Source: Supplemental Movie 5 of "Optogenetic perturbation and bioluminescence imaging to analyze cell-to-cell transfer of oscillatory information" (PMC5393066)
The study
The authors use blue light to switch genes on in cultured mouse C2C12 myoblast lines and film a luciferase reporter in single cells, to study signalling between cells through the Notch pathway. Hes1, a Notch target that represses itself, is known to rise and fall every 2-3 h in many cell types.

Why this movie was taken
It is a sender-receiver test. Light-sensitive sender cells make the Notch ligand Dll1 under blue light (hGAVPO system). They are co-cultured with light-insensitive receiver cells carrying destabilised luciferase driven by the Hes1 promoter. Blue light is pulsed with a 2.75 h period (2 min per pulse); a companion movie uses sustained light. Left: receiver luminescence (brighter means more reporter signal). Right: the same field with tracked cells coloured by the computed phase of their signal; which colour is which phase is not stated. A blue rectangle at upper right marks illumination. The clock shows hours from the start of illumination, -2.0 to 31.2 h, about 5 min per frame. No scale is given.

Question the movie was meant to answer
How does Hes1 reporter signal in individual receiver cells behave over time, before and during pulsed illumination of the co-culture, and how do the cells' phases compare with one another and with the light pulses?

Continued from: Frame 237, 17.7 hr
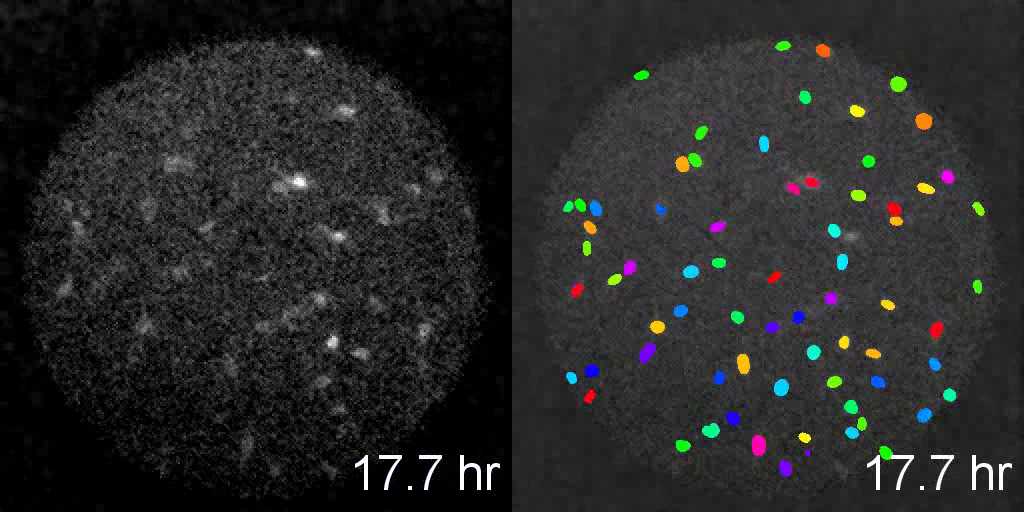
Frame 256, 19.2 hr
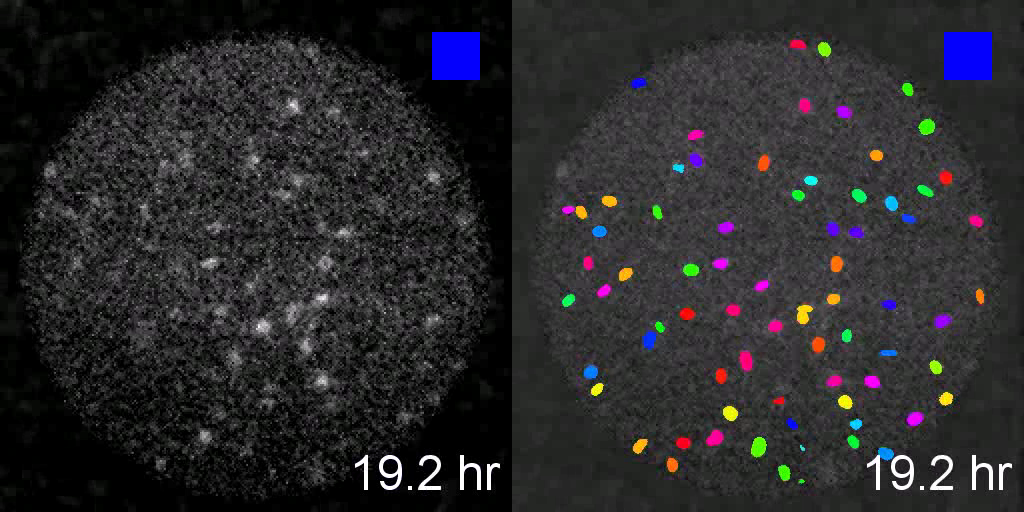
Receiver myoblasts leave a shared trough and make a seventh rise in mean Hes1 reporter, but they climb raggedly, so only a loose population rhythm reaches the eighth light pulse. Phases gather around 17.9 h, near the trough. They then pass into rising sectors at different times, and through much of 18.4-19.2 h they are little better aligned than chance. Mean reporter still climbs by about a quarter, and central and upper receivers brighten by 18.5-19.0 h. That is just under two hours after the 16.5 h pulse, consistent with Dll1 raising Notch input as Hes1 self-repression lifts in some cells. The pulse marked now falls shortly before the mean peak, too late to have driven this rise.

The two adjacent upper-middle receivers fade from 18.2 h while others climb, and are in trough-like phases by 19.2 h. Their persistence out of step suggests intrinsic Hes1 cycling with weak or mistimed Notch input. The brighter presumed daughter at lower right also fades by 18.2 h, so its difference from its sister was probably temporary.

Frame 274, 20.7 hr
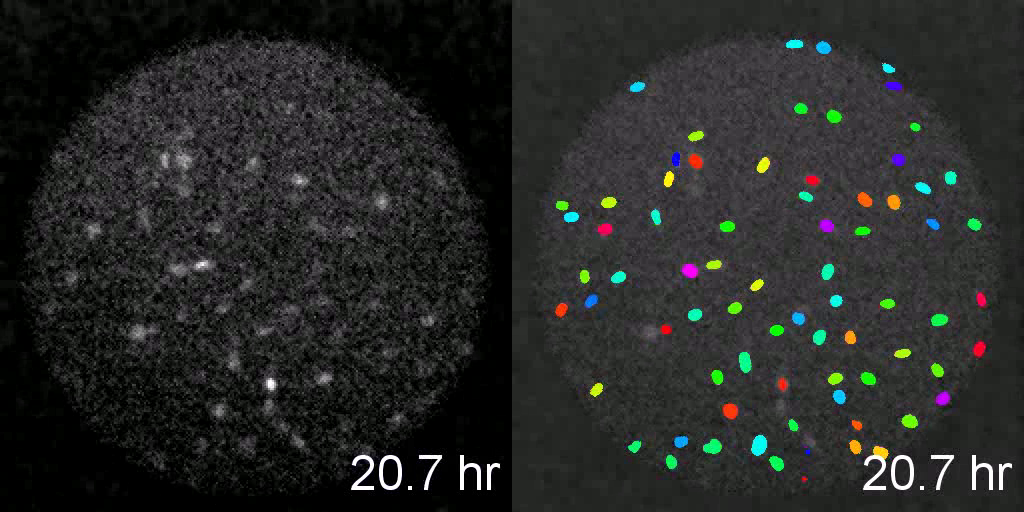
Most receiver myoblasts fall together from their seventh shared Hes1 peak into late-decline and trough phases, so the common rhythm completes another cycle. Central-cluster cells that glow at 19.2-19.7 h are dim or near background by 20.7 h, fitting Hes1 self-repression and luciferase decay. The phases gather about 2.8 h after the 17.9 h gathering, close to the pulse period. At the two-hour lag, Dll1 from the 19.2 h pulse would support the next recovery.

The out-of-step minority remains. Upper-left receivers and one right of centre brighten from about 19.7 h as most decline. The two adjacent upper-middle receivers now part: one reaches peak phases while its neighbour fades, so their earlier agreement was not stable coupling.

Another right-of-centre receiver flares by 19.5 h, elongates around 20.0-20.2 h and fades by 20.7 h. A lower-central one becomes bright and compact from 20.5 h. Either may be in mitosis, but no daughters are clearly resolved.

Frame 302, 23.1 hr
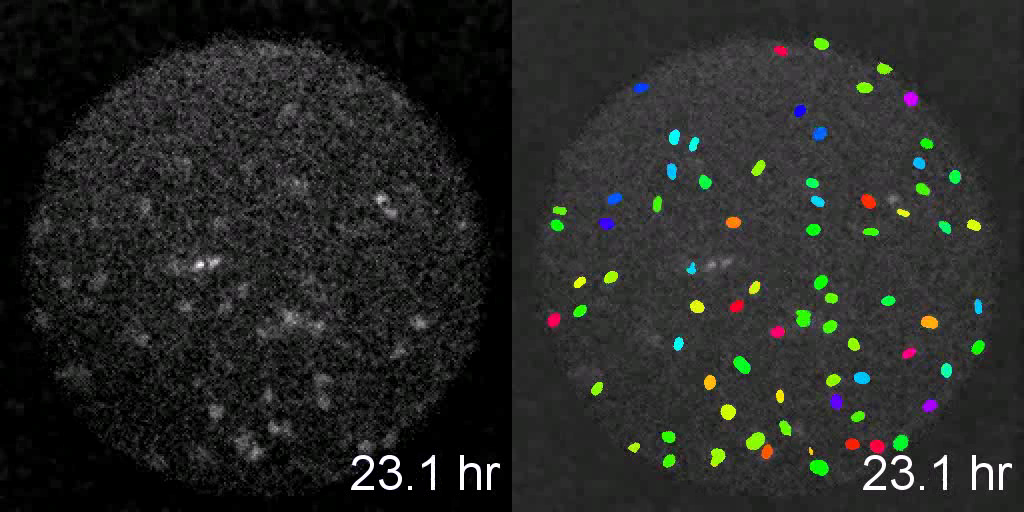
Receiver myoblasts complete an eighth shared rise and fall in Hes1 reporter, so the majority rhythm persists. Phases leave the trough by 21.2 h, about two hours after the last pulse, consistent with Dll1 raising Notch input as Hes1 self-repression lifts. Lower-central receivers glow most around 21.9-22.3 h, roughly 2.75-3 h after the last peak, and dim as phases gather again by 23.1 h. The ninth pulse, at 22.0 h, again falls near the peak of mean reporter.

The alignment is partial: many right-hand and lower-right receivers are only starting to rise at 21.9 h, and several lower-right ones reach peak phases as the majority nears its trough. Uneven sender contact or different intrinsic periods could explain this.

A central-left receiver and one right of centre each resolve into two bright bodies, by 22.7 and 23.1 h, probably divisions. The upper-left receiver flares compactly at 21.0-21.9 h, and the lower-central one fades; neither shows clear daughters, so mitosis remains unproven.

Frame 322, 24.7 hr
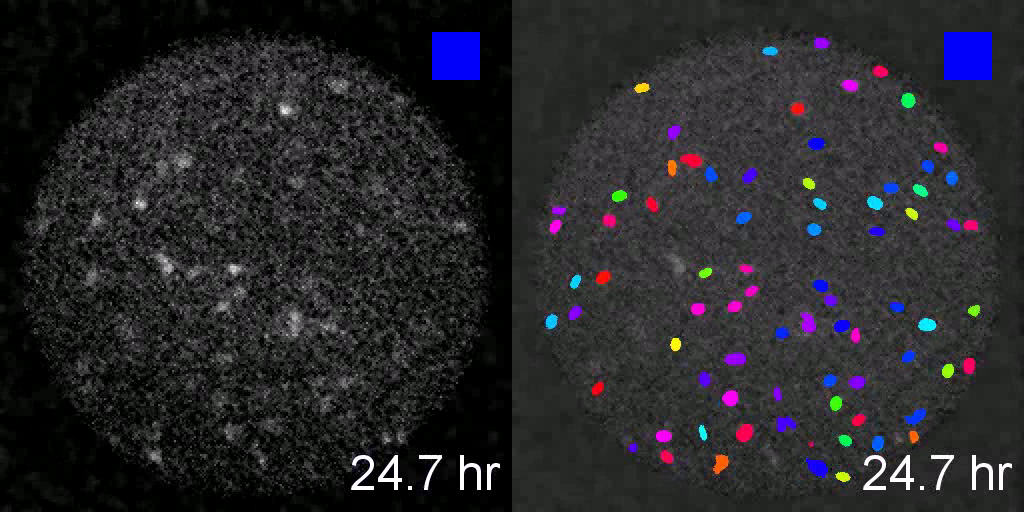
Receiver myoblasts leave the trough and begin a ninth shared Hes1 rise, so the loose majority rhythm continues into the tenth light pulse. Many lower receivers dim by 23.7 h; majority phases then move into the rising sectors by 24.2 h, and central-left receivers brighten by 24.5-24.7 h. That is roughly two hours after the ninth pulse was due, consistent with Dll1 raising Notch input as Hes1 self-repression lifts. The pulse marked now finds most cells late in their rise, too late to have caused it.

Alignment remains incomplete: several right-hand receivers are still near trough phases. Two faint upper-middle receivers race through much of the computed cycle by 24.2 h, probably partly noise. The central cluster stays bright even through trough-like phases, supporting a higher baseline in some cells.

Both recent pairs fade, and the central-left bodies move apart, supporting division. An upper-middle receiver flares by 24.2 h without visible daughters, so it may simply be peaking.

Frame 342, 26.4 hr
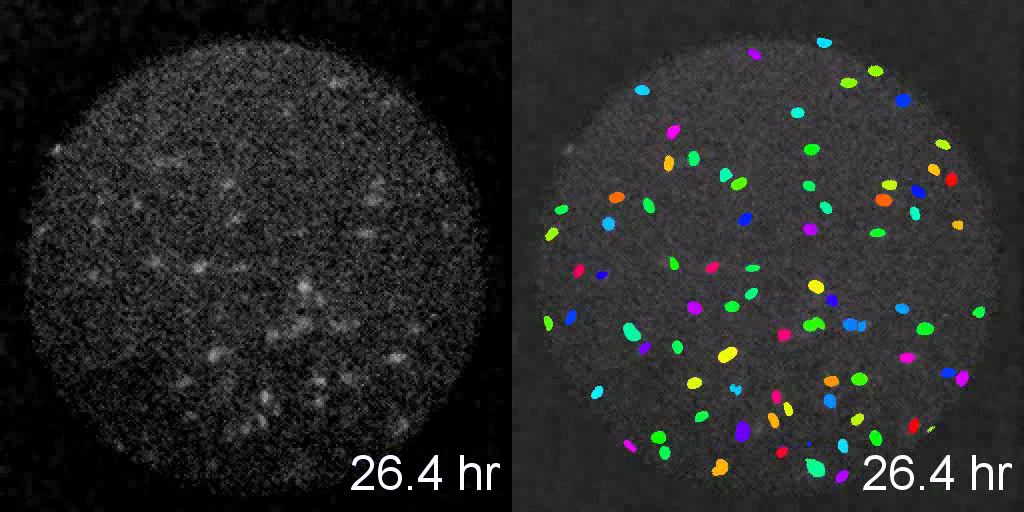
Most receiver myoblasts complete their ninth shared Hes1 rise and fall back toward a trough, so the loose rhythm persists beyond 26 h. Central and lower receivers glow most around 25.3-25.6 h and many fade by 26.2-26.4 h, fitting Hes1 self-repression and luciferase decay. This peak comes about 3-3.5 h after the last, somewhat longer than the pulse period, although broad peaks make the timing uncertain. The 24.7 h pulse lands shortly before the peak; at the two-hour lag, its Dll1 would support the coming recovery.

Phases gather as cells decline, most clearly by 26.2 h, but a scattered minority remains out of step. Several right-hand receivers that were late at 24.7 h still trail, and two adjacent ones brighten by 26.4 h as most cells dim. Their intrinsic period or sender contact probably differs.

The upper-middle receiver stays bright to 25.3 h, then fades without visible daughters, supporting a Hes1 peak rather than division.

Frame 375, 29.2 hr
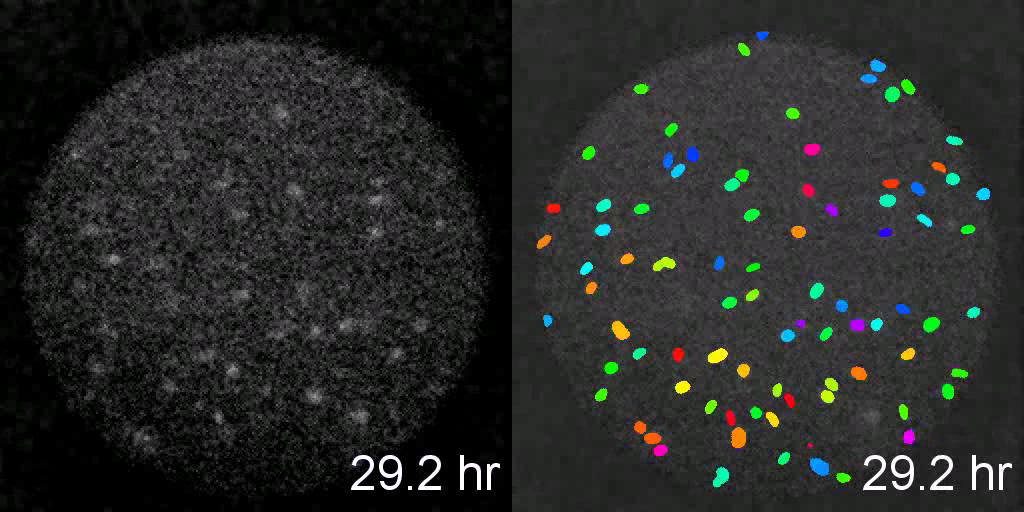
Receiver myoblasts show only a faint tenth shared rise in Hes1 reporter, and their common phase is lost for much of it. Phases spread over nearly the whole cycle by 26.8 h and stay no better aligned than chance through most of the interval to about 28.5 h. Left, upper and central receivers brighten, many peaking around 27.8-28.2 h, about 2.5-2.75 h after the last peak, but mean reporter changes by only about a tenth. Phases partly regather in the decline by 29.2 h, fitting Hes1 self-repression and luciferase decay. The eleventh pulse, at 27.5 h, again falls too near the peak to have driven this rise if the two-hour lag holds.

One elongated lower-central receiver makes a full cycle in 2.8 h, ending at its starting phase, slightly offset from the majority. Such cells may share the pulse period without sharing its phase, as uneven Notch delay or a free-running clock would allow.

A two-lobed central receiver resolves into two bodies by 27.3 h; the untracked one stays bright to 28.2 h while its partner fades. This is probably a division, though touching neighbours separating would look similar.

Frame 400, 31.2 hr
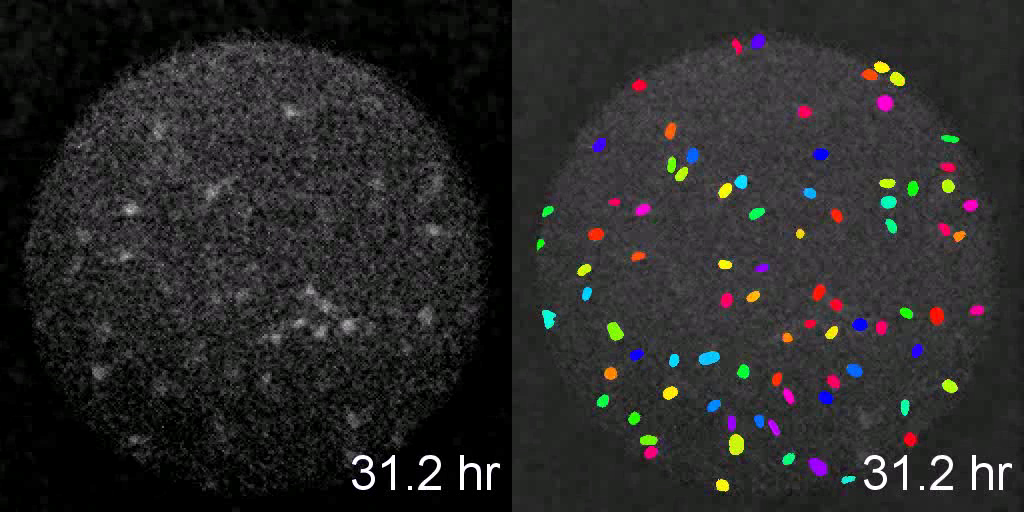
Receiver myoblasts leave their trough and make a weak eleventh Hes1 rise, ending the movie only loosely aligned. Most have dim reporter around 29.3-29.8 h, then many advance together through rising phases by 30.2-30.6 h. A group right of centre brightens, staying high to 31.2 h, about 3 h after the last peak. This recovery begins about two hours after the 27.5 h pulse, again consistent with Dll1 boosting Notch input as Hes1 self-repression lifts; the twelfth pulse arrives at 30.2 h, during the rise.

Two right-hand neighbours reach peak phases by about 29.8 h and decline while the majority climbs, and by 31.2 h phases span nearly the whole cycle, with only a modest excess in peak and declining phases. Some faint receivers' phases jump or reverse, so noise exaggerates the scatter.

Across the movie, receivers keep cycling near the pulse period, but common phase weakens after the early pulses. This fits weak, uneven entrainment. In the sustained-light companion, alignment falls to chance after the early rise, which argues against one initial reset of free-running clocks, although sustained Notch input is not the same as a single pulse.

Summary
Receiver myoblasts run a Hes1 rhythm of their own: Hes1 represses its promoter, short-lived Hes1 and destabilised luciferase decay, and expression returns, every 2-3 h in mouse cells (PMC7910593). Before light (-2.0 to 0 h) receivers cycled out of step. Blue light should make unseen senders produce Dll1, which activates Notch on touching receivers and lifts Hes1.

Phases gathered by 1.6 h, and most receivers rose together to a first peak around 2.6 h, when mean reporter was about 1.7 times its pre-light level. Later peaks of mean reporter came near 5.7, 8.7, 11.1, 14.1, 16.9, 19.5, 22.2, 25.4 and 27.9 h, averaging 2.8 h apart, with a weak last rise towards 31 h. Troughs came 1.3-2.0 h after each pulse, a plausible delay for making Dll1 and relaying Notch signal, so each pulse fell near the peak of the previous response. The swings shrank quickly, the second being less than half the first. On a scale from 0 (scattered) to 1 (identical), phase alignment was 0.15 before light (chance 0.14), 0.75 at 4.0 h and about 0.2-0.3 from 9 h on (chance about 0.11). It usually tightened in declines and troughs and approached chance during many rises, as at 13.5, 16.5, 19.0 and 28 h.

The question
Receivers oscillate before and during illumination. Their phases are scattered at -2.0 h, rise together by 2.7 h, are tightest at about 4.0 h and rise together again at 5.4 h; after about 8 h only a partial bias remains. The group rhythm stays close to the 12 pulses, marked every 2.75 h from clock 0, with peaks drifting roughly half an hour later after about 22 h.

Sustained light in the companion movie also gives a first shared peak near 2.6 h, but alignment then falls to chance from about 6 h onward. Repeated pulses therefore seem to maintain partial alignment that one initial reset does not, which favours weak, repeated entrainment. Sustained light is not a single pulse, however, and without receiver-only cultures or a measure of Notch, Dll1's role is inferred. Many cells stay out of step, as at 14.6 and 31.2 h.

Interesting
1. Phases begin narrowing by 0.7-1.0 h, perhaps before senders can deliver Dll1. In the sustained-light movie they are already aligned at light onset, so the phase calculation may anticipate the coming rise, or handling may align cells; a direct light effect is not excluded. Confidence is moderate that the early narrowing is not Dll1 alone. Pulse receivers alone, and co-cultures with senders lacking Dll1, with repeated starts.

2. Some receivers cycle near the pulse period at another phase, such as the lower-central cell from 26.4 to 29.2 h; others stay out of step for hours. Sender contact or intrinsic period may differ. The behaviour is moderately certain, its cause is not. Label senders, map contacts, and vary the sender ratio and pulse period.

3. Receivers often flare, become two bodies and fade, sometimes with altered phase (6.5, 7.7 and 13.5 h), while tracked cells roughly double, from 42 to 81. Division may perturb the Hes1 clock, or rounding may concentrate signal; proliferation could also change sender contact. Divisions are probable, a phase reset uncertain. Add a nuclear marker and a constitutive reporter, and compare dividing with arrested receivers.

